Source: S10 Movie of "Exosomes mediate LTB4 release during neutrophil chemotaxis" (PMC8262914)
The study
Neutrophils exposed to the chemoattractant fMLP make and secrete a second attractant, the lipid LTB4. The authors study how LTB4 leaves the cell, and what it does for the cell that makes it and for neighbouring cells, using human blood neutrophils and a neutrophil-like cell line.

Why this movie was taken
It compares neutrophils given MK886, a FLAP inhibitor that blocks LTB4 synthesis, with vehicle (DMSO) controls, separately and mixed in equal proportion. Cells move under agarose on a gelatin-coated surface in an fMLP gradient of about 50 pM/µm. Colours are cell-tracking dyes that only identify the population. Left panel: DMSO cells, red. Middle: MK886 cells, red. Right: mixture, DMSO cells green and MK886 cells red. The caption gives one image every 60 s for 40 min. No clock or scale bar is visible in the frames supplied, and the side of the fMLP well is not labelled.

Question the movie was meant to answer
How do MK886-treated and control neutrophils move in the fMLP gradient, and does the movement of treated cells depend on whether untreated cells are present?

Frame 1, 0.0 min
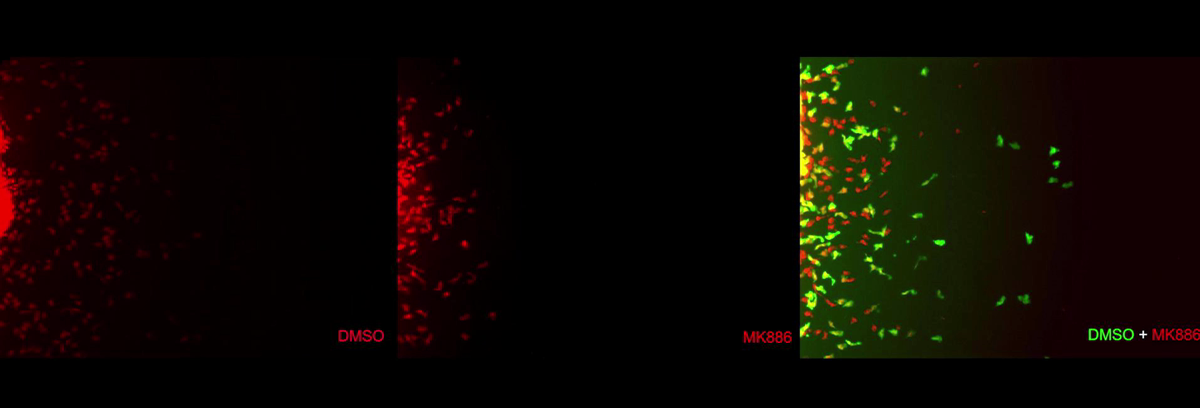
These neutrophils crawl under agarose up an fMLP gradient, which they sense through formyl peptide receptors coupled to Gi; this drives actin-rich protrusion at the front and myosin contraction at the rear. From other work, fMLP also triggers release of arachidonic acid, which FLAP helps 5-lipoxygenase convert toward LTB4. Secreted LTB4 acts on BLT1 on the producer and its neighbours, relaying and amplifying the primary signal. MK886 blocks synthesis but should leave both receptors usable, so the mixture asks whether LTB4 from DMSO cells can restore migration in cells that make none.

Migration is already under way: in each panel, cells have spread from a dense population at one edge, probably the loading-well side, with the fMLP source presumably opposite. DMSO cells alone are scattered well into the gap, whereas MK886 cells alone remain more concentrated near the edge, consistent with weaker recruitment without LTB4. In the mixture, DMSO cells supply most of the farthest migrants and many are elongated with tails; MK886 cells are mostly compact and lie behind them, though many have left the edge. One frame cannot give speed, directionality or rescue, and different starting distributions or dye brightness could contribute to these differences.

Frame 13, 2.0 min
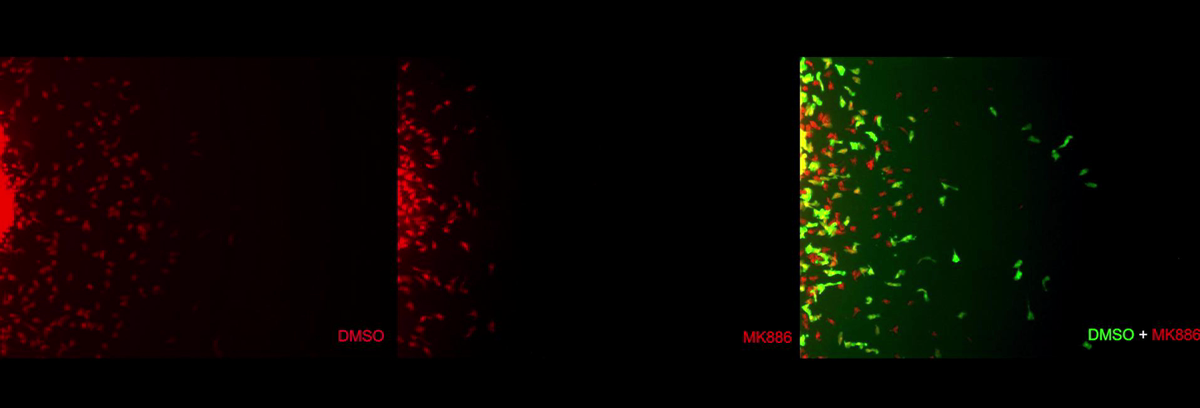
The leading DMSO cells in the mixture are actively polarised and crawling away from the loading side. Over two minutes, the two foremost cells of the early leading group advance by roughly two to three cell lengths and others beside them by one or less, changing from compact to stretched and bent forms as they go. That fits cycles of actin-driven extension at the front followed by myosin-driven retraction of the rear. The two foremost come nearly end to end at 1 min, then separate by 2 min; one close pass is not evidence of LTB4 relay. Some other DMSO cells drift sideways, so advance is not perfectly straight.

In the separate panels, the DMSO front also moves outward and more cells enter the gap, whereas the MK886 front gains little, supporting weaker recruitment. MK886 cells in the mixture still mostly trail, and changing background in their dye channel prevents judging rescue from their numbers. Because shape changes within a minute, my earlier elongated-versus-compact contrast should not be read as a stable effect of treatment.

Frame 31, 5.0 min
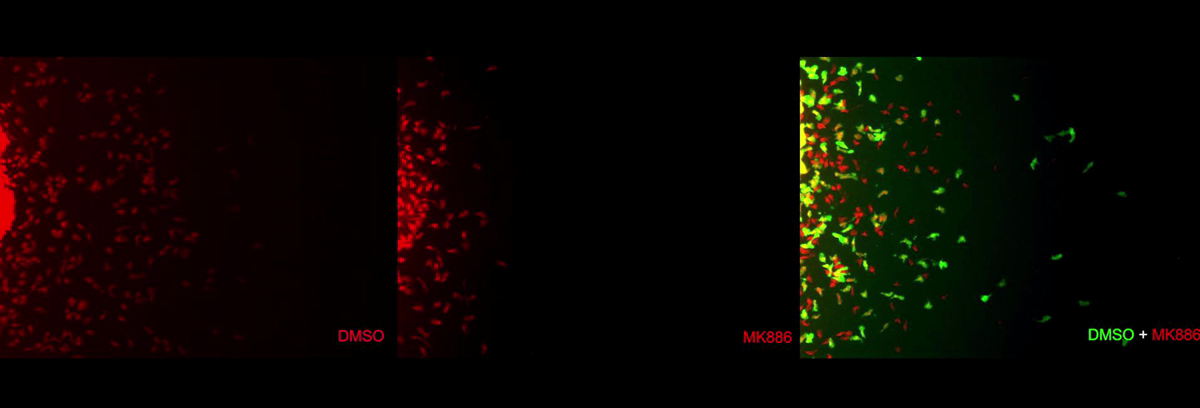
DMSO neutrophils keep leaving the loading-side reservoir while the cells ahead of them continue outward, so recruitment and migration are proceeding together. In DMSO cells alone, new cells emerge beside the dense mass and the scattered front shifts about four cell lengths farther into the gap in three minutes. Cells in the MK886-only panel change shape and shuffle locally, but most stay crowded and only a few at the margin gain ground. They are therefore motile; what looks weak is net outward movement, as expected if fMLP still activates the motility machinery without LTB4 amplification.

In the mixture, the foremost DMSO cell advances roughly two to three cell lengths, while several others near it pause, turn or bunch together, so speed and heading vary even within one population. MK886 cells there now make ground too: their front moves out by about two and a half lengths and the number beyond ten lengths from the edge rises from about 12 to 23, while the MK886-only front hardly shifts. A head start alone would not give this extra advance, so it is an early sign that DMSO cells help, probably by supplying LTB4, though looser crowding in the mixture could contribute.

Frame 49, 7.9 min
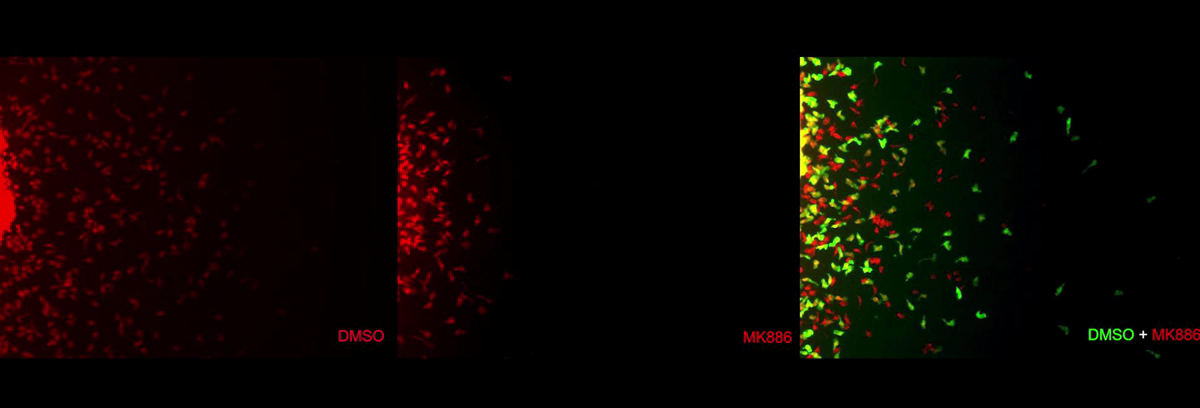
MK886 neutrophils now migrate better among DMSO cells than alone. In the mixture, several leading MK886 cells gain roughly two to four cell lengths and mingle with the middle ranks of DMSO cells, so "mostly trail" fits them less well now. In the MK886-only panel, the outermost cells gain one or two lengths at most. Because this compares advance rather than position, it strengthens the case for rescue: LTB4 from DMSO cells probably engages BLT1 on cells that cannot make it. Physical contact or another secreted factor could also contribute.

DMSO cells alone keep a steady outward front, its leader gaining several cell lengths on a nearly straight path. In the mixture, some of the farthest DMSO cells stall or turn sideways, so being ahead does not mean moving fastest. A mixed cluster loosens within a minute, and a compact group of MK886 cells forms later; crowding or adhesion could explain such groups without swarming. Cells carrying both dye signals cannot be assigned confidently.

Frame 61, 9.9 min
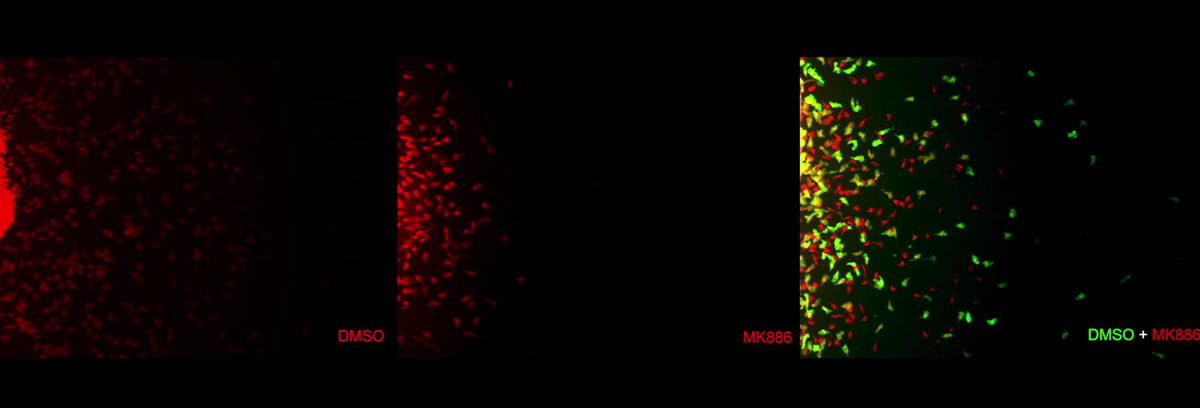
The crowding among MK886 neutrophils in the mixture is transient. The compact group noted earlier has broken up within a minute and its cells are interspersed with DMSO cells, which favours passing contacts or brief adhesion over a stable swarm.

MK886 cells still advance in company: in the mixture their front gains about one and a half cell lengths and roughly ten more pass beyond ten lengths from the edge, whereas the best cell in the MK886-only panel gains about one length and its front makes no clear net gain. The difference persists as in the previous interval, so help from DMSO-derived LTB4 remains the likeliest reading. One cell carrying the MK886 dye now lies beyond its peers, but I cannot trace its path.

DMSO cells in the mixture differ sharply: the farthest keeps a straight outward course, two others gain about two lengths, and a neighbour stays in place while rounding up. Polarity is probably being renewed cell by cell. DMSO cells alone keep dispersing from the reservoir, and their front moves out by about one length even though their dye dims.

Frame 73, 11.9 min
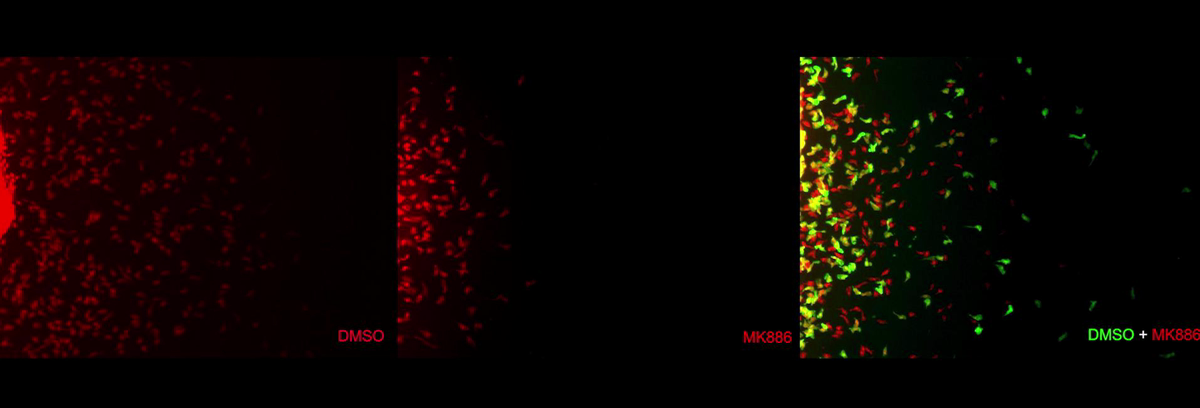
MK886 neutrophils can make sustained outward progress when DMSO cells are present. A leading MK886 cell in the mixture now advances in two successive steps, gaining about two to three cell lengths in two minutes. The two leaders in the MK886-only panel also hold an outward course but gain only about one length each, and a neighbour just behind them gains almost none. This fits DMSO-derived LTB4 boosting fMLP-driven motility through BLT1, though a few leaders cannot represent the population, and other secreted factors remain possible.

DMSO cells in the mixture still vary. One gains roughly three to four lengths, while another stretches into a long, thin form with little net advance, probably because its front extends before its rear releases from the gelatin. The farthest gains only one or two.

DMSO cells alone keep feeding the gap, and their front moves out by about one to one and a half lengths. Their dye brightens everywhere, which exaggerates how many cells seem to appear, but the advance continues the pace of the dimmer minutes before.

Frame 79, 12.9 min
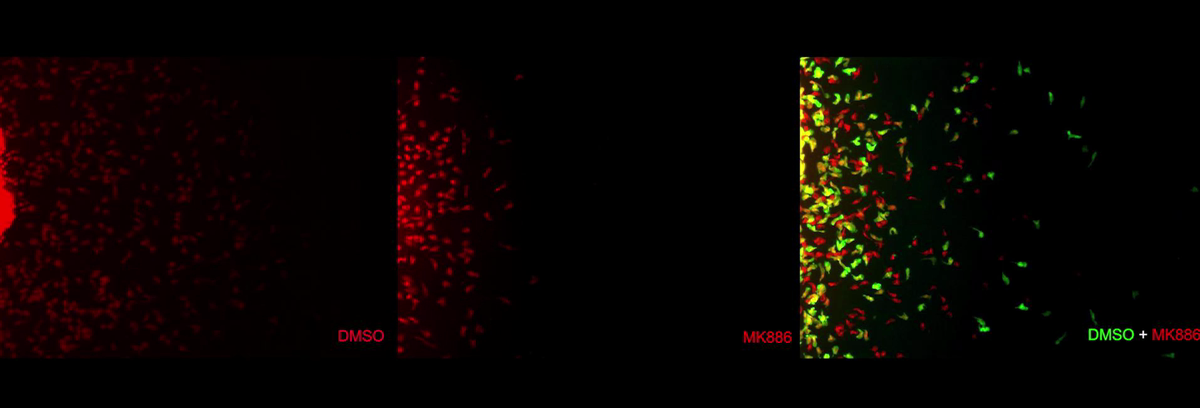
The neutrophils' motility differs from cell to cell more than their treatment alone would predict, even within a minute. In the mixture, several DMSO cells, including the farthest, gain about one cell length, and two that were touching appear to separate, one heading outward and the other sideways. Other DMSO cells beyond the crowd mainly shift sideways. The long, thin cell shortens without advancing and its body even slips back slightly. Front retraction is therefore likelier here than the delayed rear release I suggested.

A faint leading MK886 cell in the mixture gains one to two lengths. The leader in the MK886-only panel gains about half a length, and another outlying cell slips slightly back. That agrees with LTB4-dependent rescue but adds little after one step.

DMSO cells alone keep edging outward at the front by less than a length. Their dye dims again, which makes cells at the rim of the dense mass look more separate, so no loosening of the reservoir can be read from it.

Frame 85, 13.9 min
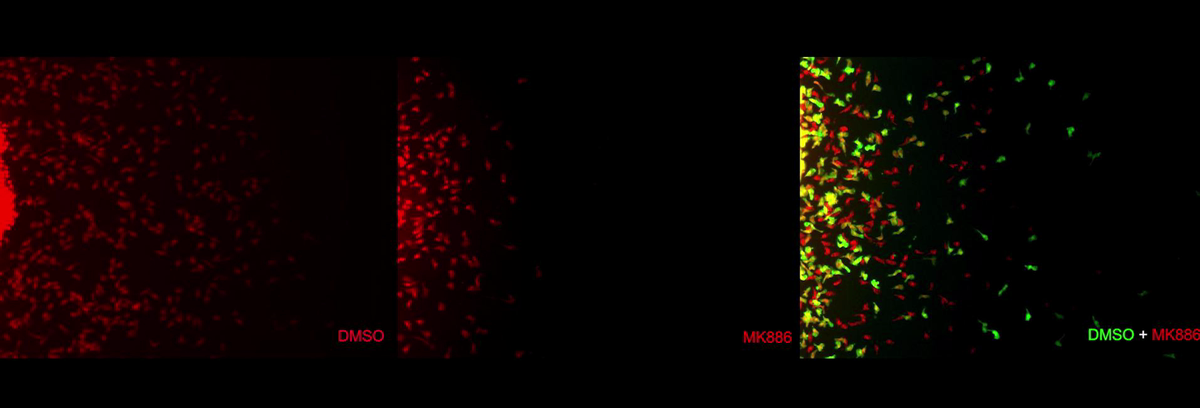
The neutrophils keep remodelling their polarity, and body shape is separating from forward progress. In the mixture, a branched DMSO cell near the front collapses into a compact form without advancing, probably by withdrawing competing protrusions before choosing a new heading. A DMSO cell behind it gains one to two lengths, while others turn diagonally or slide sideways. The farthest traceable DMSO cells gain one length or less.

The faint leading MK886 cell in the mixture holds its outward course and gains about two lengths. The MK886-only leader gains about half a length while veering sideways, and most margin cells barely progress. This again favours help from DMSO cells, through LTB4 or another factor, but rests on one dim cell.

DMSO cells alone form short strings beyond the reservoir, which could be brief contacts or chance alignment rather than relay-driven streams. The brighter dye blurs the reservoir's rim, while the front makes little further gain in this minute.

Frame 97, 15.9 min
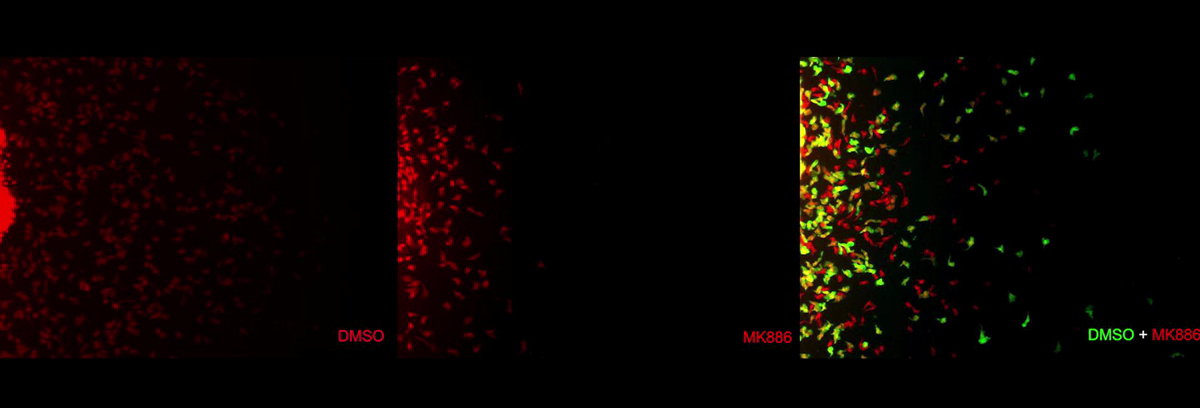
The DMSO neutrophils ahead of the crowd in the mixture keep their polarity while steering off the shortest outward path. Two probably travel about three cell lengths over two successive steps, both obliquely and increasingly sideways, and a third gains about two lengths more directly outward. Others ahead of them remodel in place, and the farthest traceable cell gains one length or less. Persistent protrusion with imperfect alignment to fMLP would produce this; local LTB4 could also bend headings, but nothing here shows it.

The faint leading MK886 cell in the mixture is among the best movers: it gains about three lengths in two minutes on a nearly straight outward course, and two MK886 cells behind it gain about two each. In the MK886-only panel, the leader gains less than half a length and another outlier swings its long axis sideways without advancing. The contrast between leaders therefore supports help from DMSO cells, although the main body of MK886 cells in the mixture makes no net gain here.

In DMSO cells alone, the strings beyond the reservoir disperse within a minute, favouring chance alignment or brief contact over stable streams. The front probably edges outward even as the dye dims.

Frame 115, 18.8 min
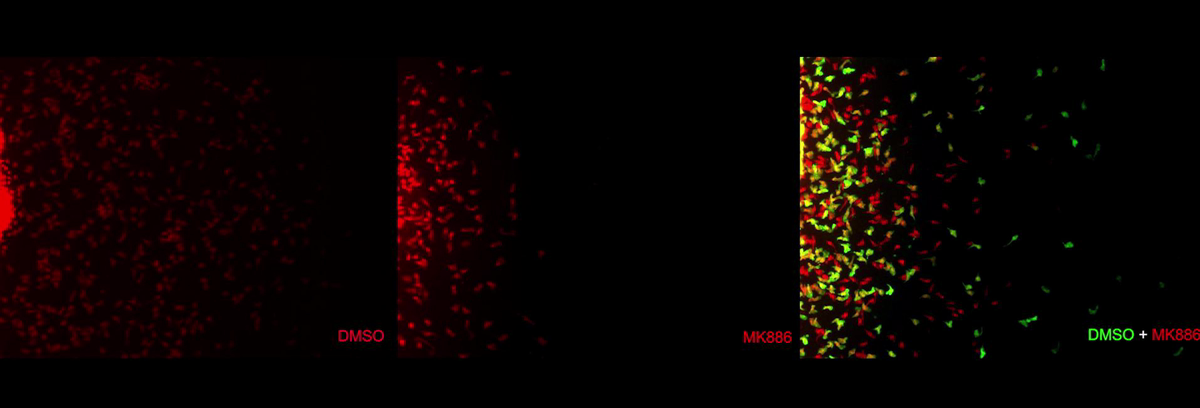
The DMSO neutrophils alone are the population making ground: their front moves out by about three cell lengths in three minutes and the number beyond ten lengths from the edge grows by about a quarter, at unchanged dye brightness. Recruitment from the reservoir therefore continues at full pace when every cell can make LTB4.

MK886 cells in the mixture scatter through the space ahead of the crowd, interspersed with DMSO cells. A few more enter this zone, but their front makes no clear net gain, so their faster early advance has slowed. Waning LTB4 supply, crowding or a weaker local fMLP cue could explain this. A loose arc of MK886 cells forms within the first minute and disperses by the next, again favouring passing contact over swarming.

The MK886-only cells are not stalled: their margin gains about half a length, one outlier gains about two, and the leader drifts mostly sideways, so fMLP may still support slow advance without LTB4. Among the DMSO cells ahead in the mixture, one holds a steady outward course for about two lengths, while others turn sideways or remodel in place.

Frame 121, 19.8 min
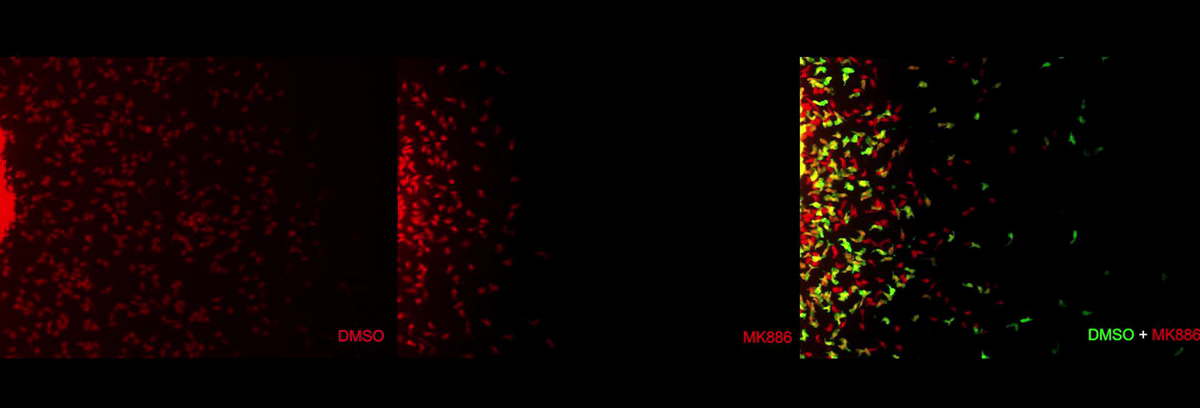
The DMSO neutrophils alone are still milling and dispersing close to their reservoir. Within one minute the pattern of cells beside the dense mass is rearranged: a clear patch next to it gains cells while other patches open. That much reshuffling fits cells that crawl and turn individually, rather than a sheet advancing together. The brighter dye makes the mass look bigger and more cells visible, so neither shows new recruitment.

Polarity and progress remain loosely linked among the DMSO cells ahead in the mixture. One advances by less than a length on an oblique course, an elongated cell becomes shorter and bent with no outward gain, and the farthest mainly shifts sideways.

MK886 cells add little to the rescue question here. Alone, the leader holds its place while another outlier gains about one length; in the mixture, their margin barely changes. Any help from DMSO-derived LTB4 therefore does not produce steady minute-by-minute progress.

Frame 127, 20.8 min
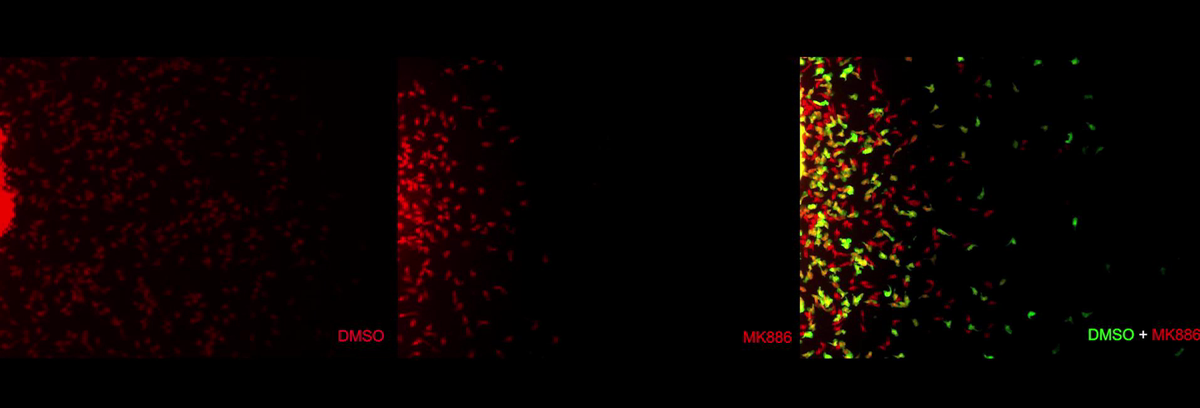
The DMSO neutrophils ahead of the crowd in the mixture are at different stages of the crawling cycle. One that was stretched along the outward direction becomes compact about one length farther on. Its rear has probably released and been pulled up by myosin contraction, unlike the earlier long cell that shortened without advancing. Nearby, an elongated cell moves about one length sideways, another rounds up in place, and the farthest gains nothing outward.

MK886 cells alone continue their slow advance: the leader and at least two other outliers each gain about half a length, so fMLP probably still gives them some direction without LTB4. In the mixture, a few MK886 cells beyond the crowd probably gain a similar amount or slightly more, but their most distant cell barely moves. This step therefore does not strengthen the rescue case.

DMSO cells alone rearrange again beside the reservoir, where a loose curved string appears, possibly by chance alignment. Their front holds or edges outward by about half a length despite the dimmer dye.

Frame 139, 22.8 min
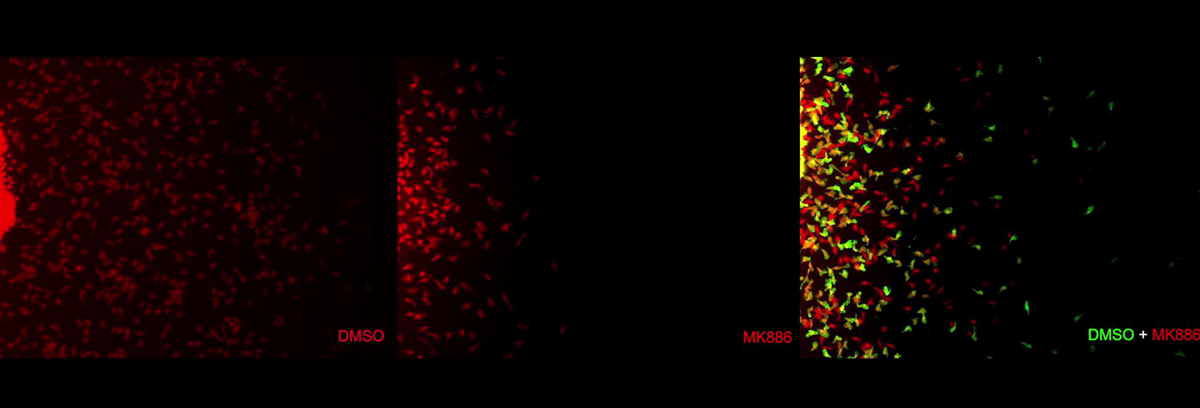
The MK886 neutrophils alone still crawl outward persistently, so blocking LTB4 synthesis leaves directed movement working, only weaker overall. The leader and another outlier each gain about one cell length over two successive steps, and a third gains about two, probably steered by fMLP alone. MK886 cells in the mixture thicken the zone just beyond the crowd and their front gains about one length, so the rescue contrast is small here.

The DMSO cells ahead in the mixture remain uncoordinated. One gains one to two lengths obliquely and the farthest one to two. Another stretches and slides sideways with no outward gain, as if it protrudes persistently but off the gradient axis.

DMSO cells alone keep filling the gap, with their front one to two lengths farther out. Beside the reservoir the cells reshuffle, without a clear sign that the dense mass itself is loosening, and the curved string has dispersed, favouring chance alignment.

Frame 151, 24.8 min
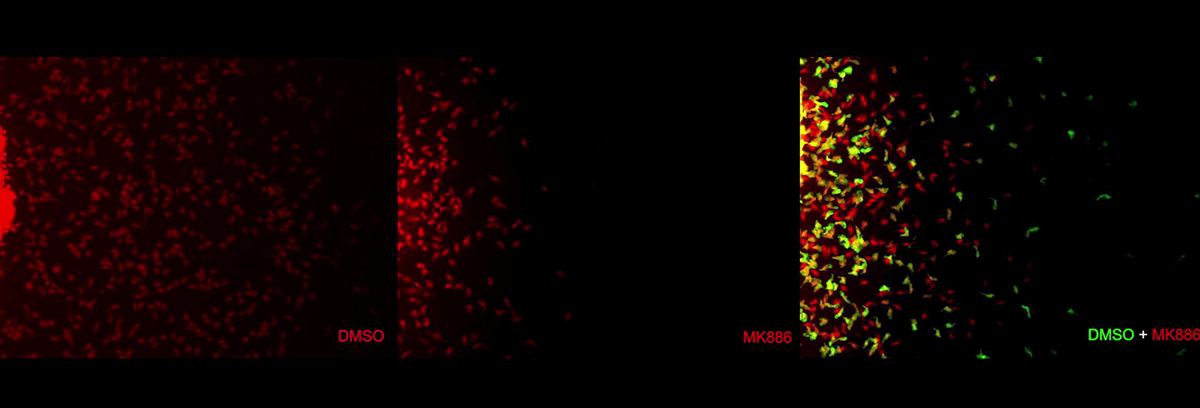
The foremost DMSO neutrophils in the mixture now hold their polarity better and track the gradient more closely than before. One gains about two cell lengths on a nearly straight outward course, and a faint one travels about as far. Another gains one to two lengths while stretching into a bent form, and one farther back gains about two obliquely. Not all cells share this: a neighbour slides sideways without progress and another slips slightly back, so there is still no coordinated front.

MK886 cells alone keep creeping outward. Several outliers gain half to one length, while the leader gains about half and veers sideways more than it advances, so their steering looks weaker but not lost. MK886 cells in the mixture stay scattered beyond the crowd, but their front makes no clear gain, so rescue gains no new support.

DMSO cells alone stay dispersed through the gap and their front holds its position. Cells at the reservoir's flank look separate or merged as the dye dims and brightens, so how many are leaving remains uncertain.

